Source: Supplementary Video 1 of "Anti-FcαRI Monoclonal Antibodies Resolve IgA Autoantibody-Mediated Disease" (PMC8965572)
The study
The authors model an IgA autoimmune skin blistering disease in mice. They use human IgA antibodies against mouse collagen XVII (anti-mCOL17 hIgA), the skin autoantigen in this disease, and test the part played by the human IgA receptor FcαRI on neutrophils. Mice have no FcαRI of their own.

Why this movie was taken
These are LysEGFP mice without the human FcαRI transgene, the comparison group for FcαRI/LysEGFP mice. One ear was injected with PBS and the other with anti-mCOL17 hIgA (35 µg). Blood vessels in the ears of anaesthetised mice were filmed 48 h later by intravital fluorescence microscopy (10x). Green is EGFP, marking neutrophils. Labels name the condition: the first frame is PBS, the last anti-mCOL17 hIgA, so the clips appear to run one after the other, in different fields. Recordings were about 20 min, 0.5 s per frame; the printed clock probably restarts at the second clip. Scale bar 10 µm.

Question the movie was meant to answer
How do neutrophils in and around ear blood vessels behave after PBS or anti-mCOL17 hIgA in mice lacking FcαRI?

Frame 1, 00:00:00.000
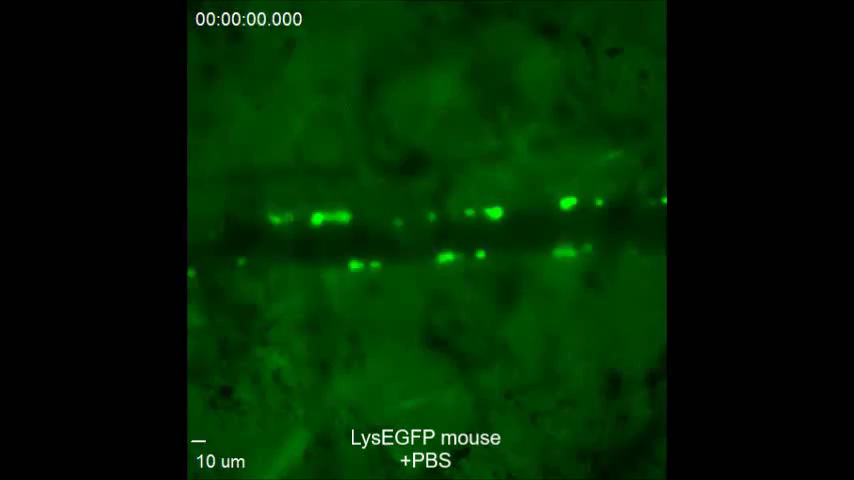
Neutrophils in this control ear are lined up along the walls of a small dermal blood vessel, while the surrounding tissue holds no clearly distinct bright cells. The blood column appears as an unlabelled dark band, probably because haemoglobin absorbs light, and about fifteen EGFP-bright cells or small groups border it on both sides. Their spacing across the lumen, roughly 30 µm, and their place at the wall suggest a venule. In venules generally, red cells push leukocytes outward, and endothelial selectins catch them so that they roll; chemokines then activate β2 integrins, which arrest the cells before they crawl and exit. Skin handling and injection alone can induce some rolling, so wall contact after PBS need not mean inflammation. One still frame cannot separate rolling from firm arrest. The longest signal, over 25 µm, is probably two touching cells or a cell smeared by motion. Dimmer spots may be out-of-focus neutrophils or monocytes, which express lysozyme M more weakly.

The experiment asks whether IgA against collagen XVII, an antigen anchoring basal keratinocytes to the basement membrane, changes this traffic when neutrophils lack FcαRI, the receptor that would let them sense clustered IgA. This PBS ear supplies the baseline.

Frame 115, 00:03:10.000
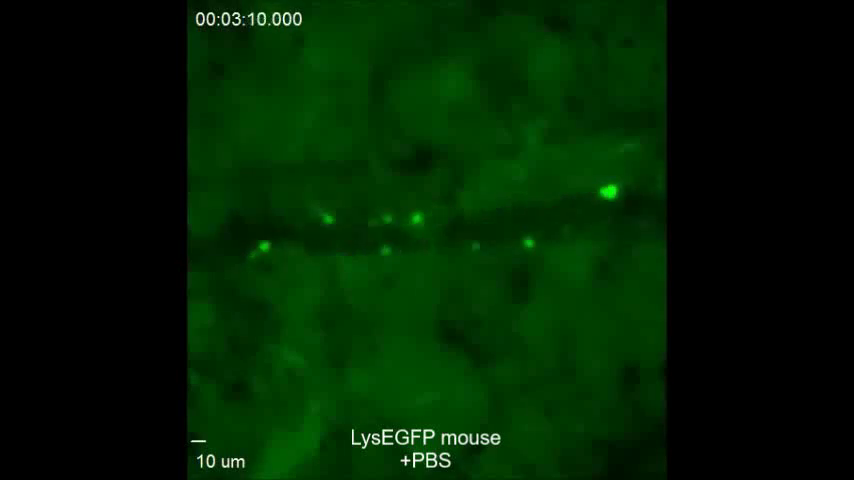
The neutrophils behave in two ways along the venule wall: some attach and hold, while others roll past them. Over the first two minutes about half of the bright cells, roughly ten of eighteen at any moment, keep the same place relative to the tissue for at least 30 s, the usual criterion for adhesion in venules, including those of the mouse ear (PMC7700516). A row of cells on the upper wall stays from about 0:50 to nearly 3:00, and several single cells on both walls hold for 40 to 75 s. Single selectin bonds are short-lived, so holds this long probably involve β2 integrins. The other cells appear in a new place at almost every time point, as expected of rolling cells that are soon carried on.

Bright cells or groups fall to about a dozen by 3:10, and many of the holds end between 1:00 and 1:50. The edges of the blood column soften over the same time, most in mid-vessel, so some of these cells probably slipped out of focus rather than letting go. No distinct EGFP-bright cells accumulate in the surrounding dermis.

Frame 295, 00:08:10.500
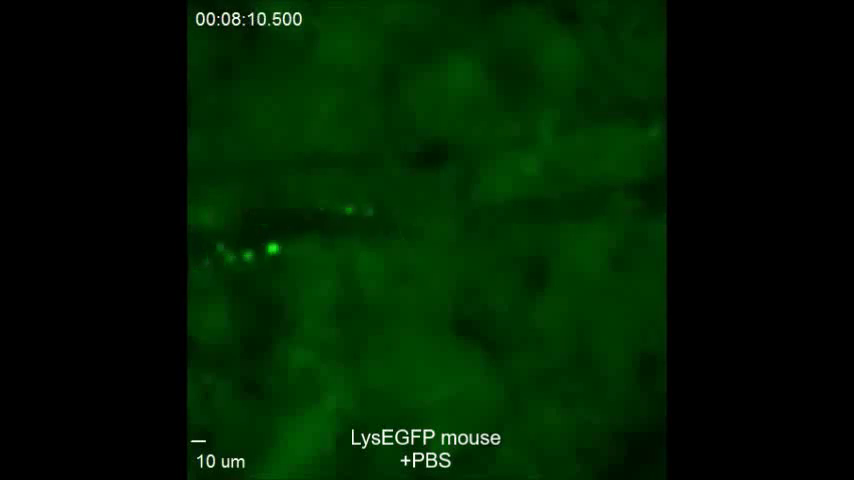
Several neutrophils stay attached to the venule wall for minutes while others keep rolling past. On the upper wall one cell holds from about 3:55 to 8:05, with a neighbour beside it until about 6:00, and on the lower wall another stays until 5:45. Relative to the tissue these cells creep only about 5 to 17 µm, all in the same direction, perhaps crawling or being pushed by flow. This fits β2-integrin arrest better than rolling, and after PBS it could reflect basal adhesion or the injection itself.

Bright cells average about ten until 5:00 or so, then drop to about four after 6:00. This is not simply detachment: the dark blood column fades from mid-vessel by 5:00 and loses its edges in one half of the vessel by about 6:15, just as the last cells there vanish. That half is leaving the focal plane, so only the other half can now be judged. There the cells also thin out, from about five to two or three.

One cell well away from the venule moves about 26 µm between 6:15 and 6:30 and is gone by 6:35, far faster than crawling, so it was probably in a capillary. No neutrophils accumulate in the dermis.

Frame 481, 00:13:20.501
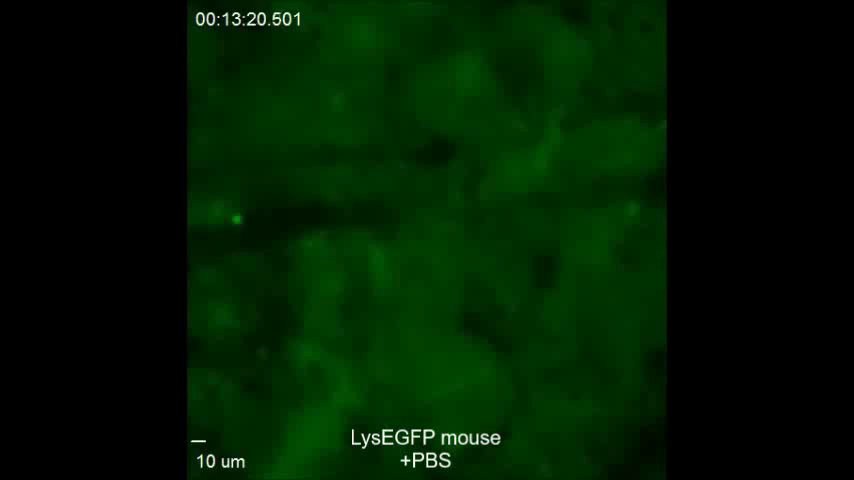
The stretch of venule still in focus captures neutrophils in brief bouts and mostly lets them go. About seven cells at 8:10 fall to one dim cell by 9:00, return by 9:55 and 10:45, and dwindle to one clear cell at the wall by 13:20. In this stretch the dark blood column keeps its contrast, so the swings here are probably real; the other half of the vessel stays blurred, and its emptiness says little.

Long holds have become rare. One cell on the lower wall stays from about 9:35 to 11:05 but creeps some 14 µm, near 10 µm/min, as an attached cell crawling along endothelium might. A close pair forms there by 11:25 and moves on along the wall, consistent with slow rolling.

The same stretch held about seven cells in the first minute and averages about three here, so capture may be declining as handling-induced adhesion fades. That is a guess from one venule. Cells seen briefly away from it leave no dermal accumulation.

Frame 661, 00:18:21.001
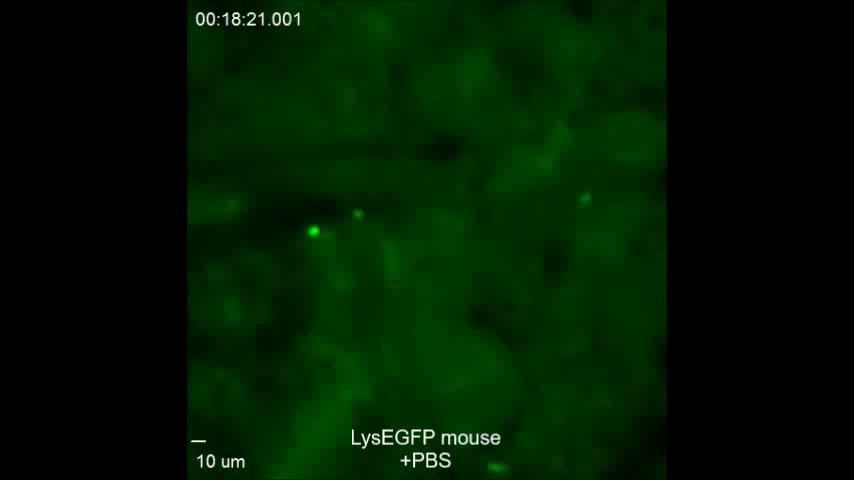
Neutrophils are still being captured at the venule wall, but only a few at a time. One or two bright cells are visible from 13:20 to 15:51, then four at 16:41, five at 17:31, mostly strung along the lower wall, and three at 18:21. This rebound shows that capture has not stopped. With half of the vessel out of focus, these numbers cannot be set against the initial fifteen; the stretch still in view usually holds one to three cells, against about seven at the start, so a decline there remains possible.

No cell clearly keeps its place for 30 s, which fits rolling and release better than firm arrest. One stretch of the lower wall is repeatedly occupied, at 14:11, 15:51, 17:31 and 18:21, by successive neutrophils, probably binding selectin-rich endothelium. The bright, round cell there now is about 10 µm across, consistent with a single neutrophil; it rolled in along the wall from about 18:00 and has slowed to roughly 1 µm/s.

An elongated cell newly visible about 160 µm from the venule may be squeezing through a capillary or crawling in the dermis; one frame cannot separate these. No dermal accumulation follows PBS.

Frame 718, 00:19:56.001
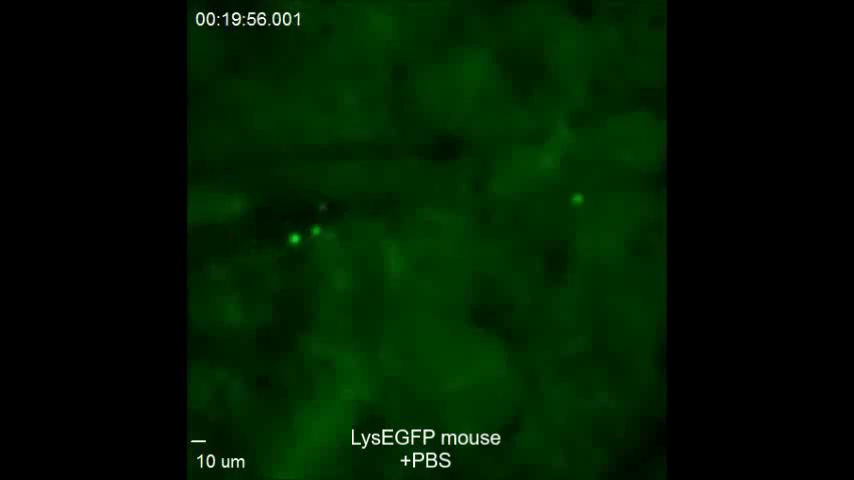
The neutrophils are rolling along the venule endothelium in one direction, at uneven speed. A bright cell on the lower wall advances about 25 µm by 18:36, overtakes a dimmer neighbour, covers about 75 µm more by 18:51 and runs on to the far edge of the view by 19:26. It travels some 240 µm at a mean near 4 µm/s, with steps from about 1 to 12 µm/s. Rolling at about 57 µm/s has been measured in ears of healthy mice (PMC7700516), so this is probably slow rolling, in which partly activated β2 integrins assist selectins (PMC8417109). Cells rolling much faster could not be followed here. The cell also crosses the out-of-focus half, so traffic there had not ceased.

The spot this cell left is empty at 19:06, and another neutrophil reaches it by 19:56, supporting successive capture. New cells keep entering upstream. Downstream, a cell, probably the dimmer neighbour, holds one place from about 19:21 to 19:56, long enough to count as brief adhesion.

The elongated cell far from the venule shifts almost 80 µm within 5 s and then pauses, so it was probably inside another vessel. No neutrophils accumulate in the dermis.

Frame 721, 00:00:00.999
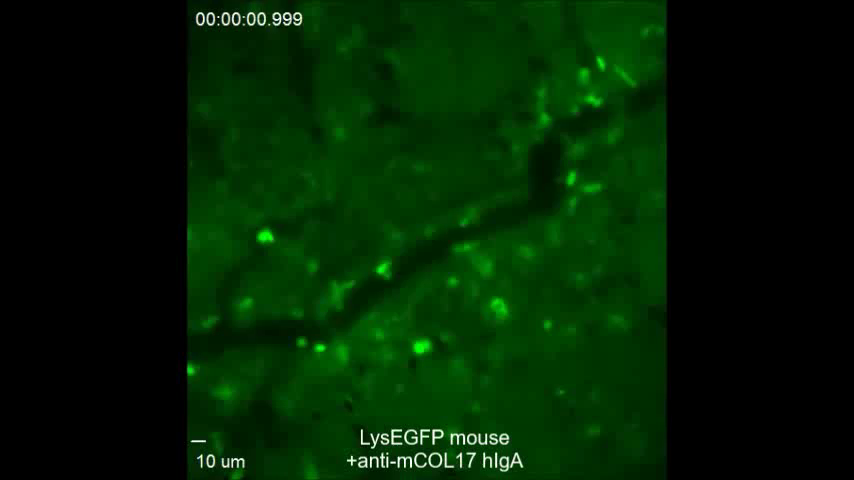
The recording now moves to the IgA-injected ear with its clock restarted, so the contrast with the PBS ear is between two tissues, not a change over time. Here EGFP-bright cells lie outside the venule as well as along it: besides cells bordering the dark blood column, several sit about 50 µm out in the dermis, and a group gathers around the vessel's bend. Some are branched or elongated, suggesting crawling cells, though the thin ones could be squeezed inside capillaries.

Neutrophils have therefore probably left the blood in the 48 h since injection, even without FcαRI. Complement activated by IgA bound to collagen XVII, or injection injury, could attract them; both are guesses. The dimmer, larger cells may be monocytes or macrophages, including residents, and this field or focal plane may simply show more of them. One frame cannot tell whether wall cells are rolling or arrested, or whether dermal cells are migrating.

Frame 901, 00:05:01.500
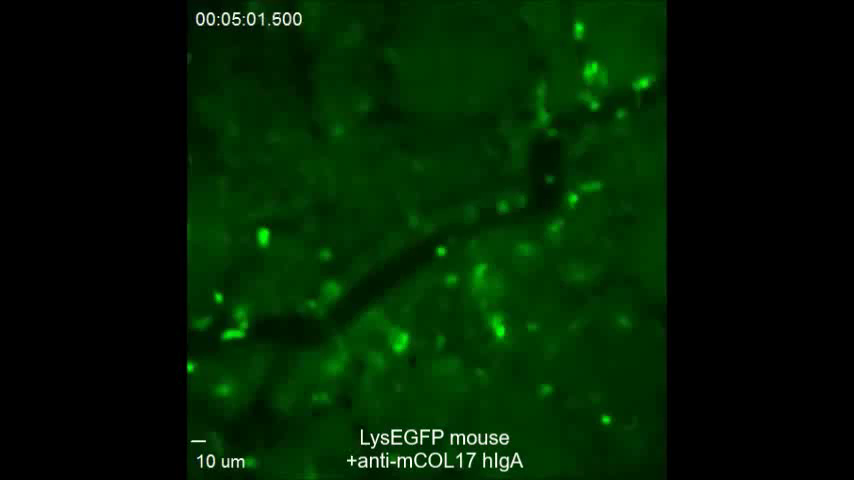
Neutrophils now reach the venule by a second route, a narrow feeder above it. One cell moves down a thin dark channel and meets the venule's upper wall, near one end of the visible vessel, by 3:51. Another rounds the bright cell above the venule at about 3:31 and covers some 80 µm from 3:01 to 5:01, near 0.7 µm/s. That is more than ten times faster than the crawling below, so blood flow is probably pushing deformable cells through a capillary. The bright cell stays put while others squeeze past it, so it is either resident beside this channel or lodged in it.

Along the venule, bright cells occupy new places at almost every time point, fitting rolling, as after PBS. One cell beside a small side branch holds until about 2:00, long enough to count as adhesion.

In the dermis below, one cell stretches out a tail and shifts about 15 µm in five minutes, and a second, farther out, does the same, each at roughly 3 µm/min. Such slow, shape-changing movement is amoeboid, so these are probably extravasated neutrophils, though monocytes are possible. Distinct dermal cells rise from about eleven to seventeen while the vessel's edges stay equally sharp, so some have probably crawled into view. No cell is seen crossing the wall.

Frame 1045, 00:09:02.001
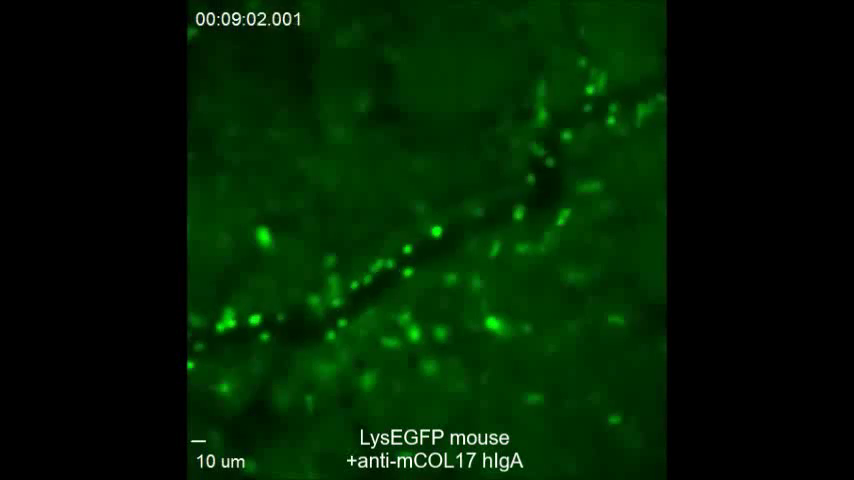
The venule's neutrophils still turn over, but by 9:02 many more touch the wall at once: about twenty bright cells dot the blood column, against roughly eight at 5:01. A chain of at least six on the upper wall occupies a stretch that held only one dim cell 40 s earlier. Such a burst suggests several neutrophils arriving together and rolling, probably by selectin bonds, although a focus shift may reveal some of them. A bright pair farther along the wall holds from 7:02 to 7:42, perhaps braked or briefly arrested.

In the dermis below, more separate cells become distinct from about 6:20 and persist. One bright cell advances about 10 µm in four minutes, and two distant cells shift in opposite directions, supporting slow amoeboid crawling rather than drift. None is seen crossing the wall, so the extra cells may have crawled into focus rather than newly left the blood. The bright cell above the venule barely moves, so it is either a paused neutrophil or a resident myeloid cell.

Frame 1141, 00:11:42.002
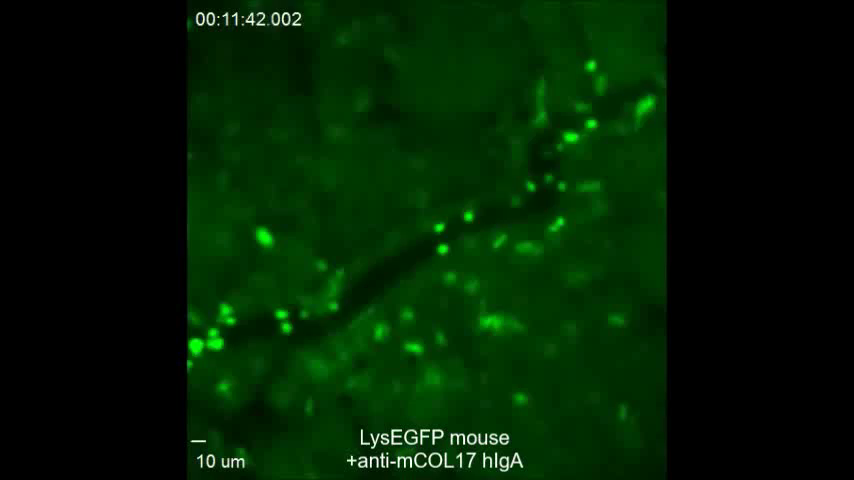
The neutrophils roll through in bursts rather than settling evenly along the venule. The six-cell chain has gone from the upper wall within 25 s, while dermal cells beside it stay distinct, favouring rolling and release over the focus shift I suggested earlier. More cells reach the side-branch junction by 10:22, but most of the straight stretch beyond it is empty at 10:47 and sparsely occupied afterwards.

Contacts concentrate instead at a few sites. On the inner wall of the bend one cell holds the same place from about 10:25 to 11:42, longer than rolling allows, so it is probably arrested by β2 integrins while others pass. The upper wall near one end of the visible vessel, where the narrow feeder opens, holds a changing cluster throughout, and the junction is occupied at nearly every time point by cells of varying brightness. These patches may display more selectin or chemokine, or slow the flow locally.

In the dermis, one cell stretches lengthwise and two others each advance about 10 µm, continuing the amoeboid crawling. The bright cell above the venule still does not move, as expected of a resident cell or one lodged beside the feeder. No cell is seen crossing the wall, and dermal cells do not clearly accumulate.

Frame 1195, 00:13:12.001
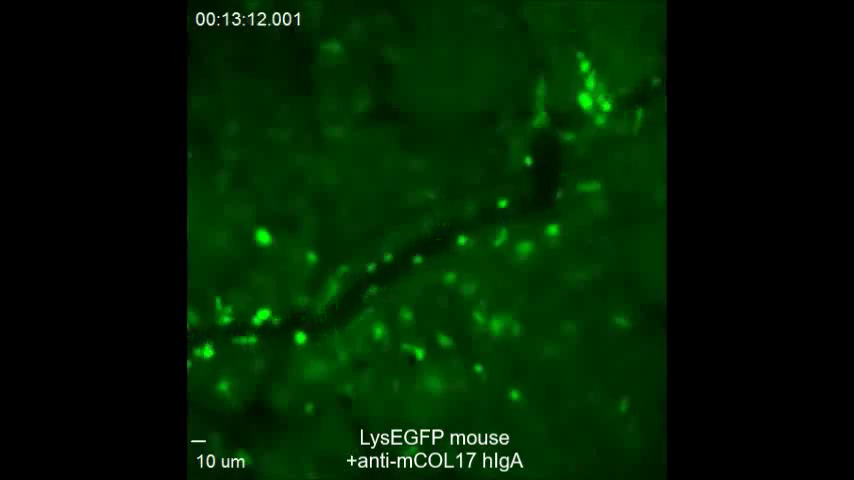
The neutrophils now show their direction: bursts roll from the venule's bend toward its opposite end. Bright cells pause at the bend from 11:57 to 12:12, a group is just past it at 12:27, three are midway along the straight stretch at 12:42, and a similar group reaches the side-branch junction by 12:57. If these are the same cells, they travel at about 3–5 µm/s, like the rolling cells after PBS, so selectin bonds probably slow them without arresting them. The cell attached to the bend's inner wall keeps its place until about 12:20, when a cell there starts creeping downstream at about 0.4 µm/s, as if the arrest were loosening. By 13:12 a chain of at least five is approaching through a tributary upstream of the bend; converging flow supports a venule.

Occupants of the junction change every 15 s, so it is more likely a slowing point than a site of firm arrest.

Below the venule, one cell appears at about 12:37, moves some 23 µm in 25 s, slowing as it goes, and then stops. At nearly 1 µm/s this is too fast for crawling, so the cell has probably lodged in a capillary. Other dermal cells only change shape slightly, and none is seen crossing the wall.

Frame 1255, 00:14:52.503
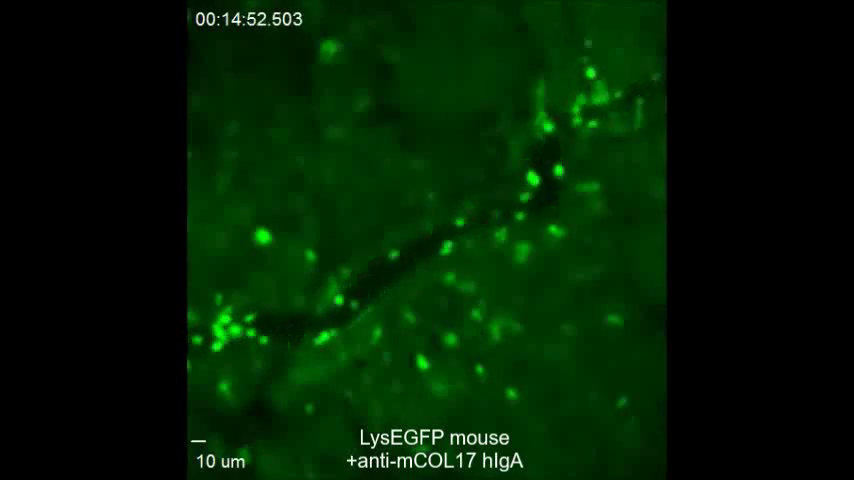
The approaching chain now rolls through the venule as a wave. Neutrophils gather at the bend by 13:27 and string out beyond it, about eight on one wall, at 13:47. They dot the whole straight stretch at 14:02, pass the side-branch junction by 14:17 and thin out behind. The wave moves at roughly 3 µm/s, strengthening the case for selectin-braked rolling with little firm arrest. A second group gathers in the tributary at 14:37, and several cells are at the bend by 14:52, so delivery is pulsed, perhaps by uneven upstream flow or release.

About ten neutrophils crowd together at the downstream end from 14:37 to 14:52. They probably slow there because of local flow, cell-to-cell crowding or stickier endothelium; 15 s is too short to call this arrest. A short row also lingers at the junction.

In the dermis, one elongated cell rounds up and advances about 8 µm, consistent with amoeboid crawling. No cell visibly crosses the wall, so this heavy traffic does not demonstrate extravasation.

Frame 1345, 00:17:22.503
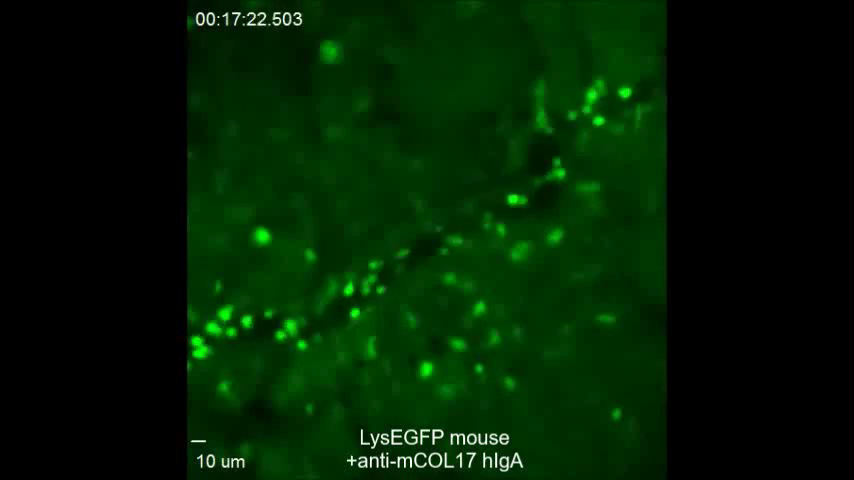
The venule keeps carrying neutrophils as rolling traffic that piles up and disperses at two slowing points. The downstream cluster has loosened into scattered cells by 15:17, re-forms by 15:42, stays crowded until 16:57, then separates again by 17:22. Most of that crowd is therefore not a fixed aggregate, but one bright core on the upper wall, where the narrow feeder opens, is occupied at every 5 s step from about 15:42 to 17:22 while neighbours come and go. One or two cells there are probably arrested by β2 integrins, although quick replacement is possible.

At the side-branch junction, cells curve across the vessel at 15:17 and pack against the lower wall at 15:42, but this has thinned to a few separate cells by 16:57. Low shear where the branch meets the venule probably prolongs selectin contacts there, while crowding slows the cells behind; stickier endothelium remains possible. The tributary still holds cells at every time point, so supply continues.

In the dermis, several cells shift about 6–10 µm in differing directions, at roughly 2–4 µm/min, consistent with amoeboid crawling without a shared heading. The bright cell above the venule stays fixed, and no cell visibly crosses the wall.

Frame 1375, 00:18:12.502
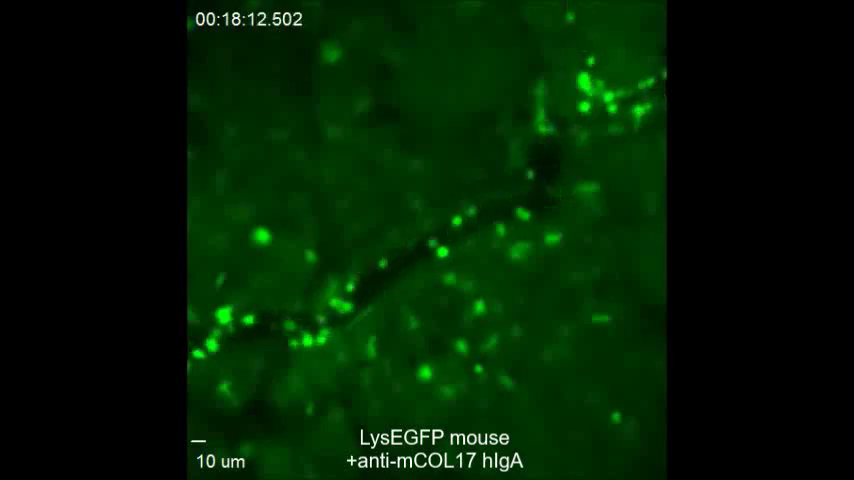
The venule is still delivering neutrophils in pulses, and the crowds they form last only seconds. By 17:47 cells pack into one mass across the downstream end, but by 17:57 it has loosened into separate cells farther along, and only a few remain by 18:12, ruling out a stable aggregate. Throughout, a bright cell at the upper wall there stays within about 2 µm while neighbours pass. It is the best candidate here for β2-integrin arrest, although serial occupants remain possible.

Behind the mass, the straight stretch is briefly almost empty. A group just past the bend at 17:47 reaches mid-vessel by 17:57 and the junction by 18:12. If these are the same cells, they roll at about 4–6 µm/s.

Upstream, neutrophils line up along what look like two converging branches, strengthening the identification as a venule and perhaps explaining its uneven supply.

Dermal cells only change shape or shift a few micrometres, and none visibly crosses the wall.

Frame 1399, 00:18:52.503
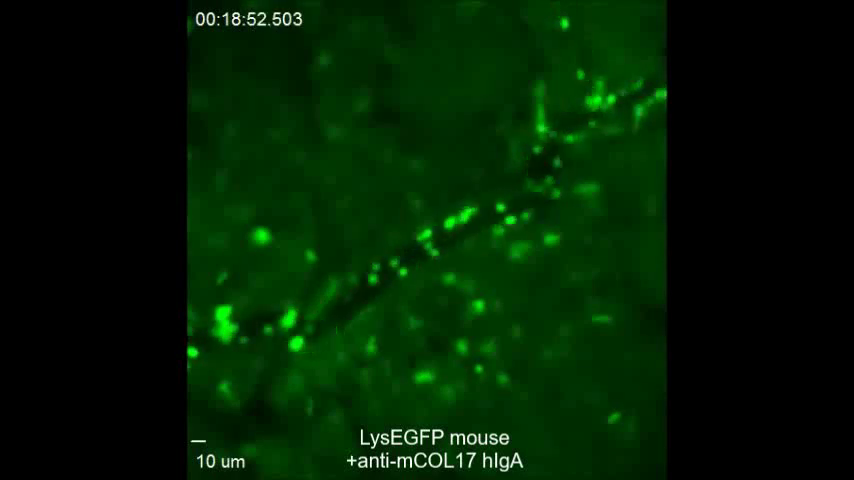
The neutrophils deliver another wave through the venule, and it shows how crowds form: fast-moving cells brake locally and others catch up. A pair descending the straight stretch covers about 35 µm in 5 s, then slows to roughly 1 µm/s once it meets the lower wall at the junction. Following cells join it into a compact mass by 18:47, which splits by 18:52. Low shear and more selectin bonds probably cause the braking.

At the downstream end, the bright upper-wall cell has held its place another 40 s. Cells leaving the junction at 18:27 pack beside it by 18:37, strengthening the case for β2-integrin arrest and suggesting it obstructs passing neighbours. Meanwhile cells refill the bend, and about a dozen occupy the straight stretch by 18:52.

In the dermis, one cell elongates, while another far above the venule shifts about 7 µm and dims, probably crawling out of focus. No cell visibly crosses the wall.

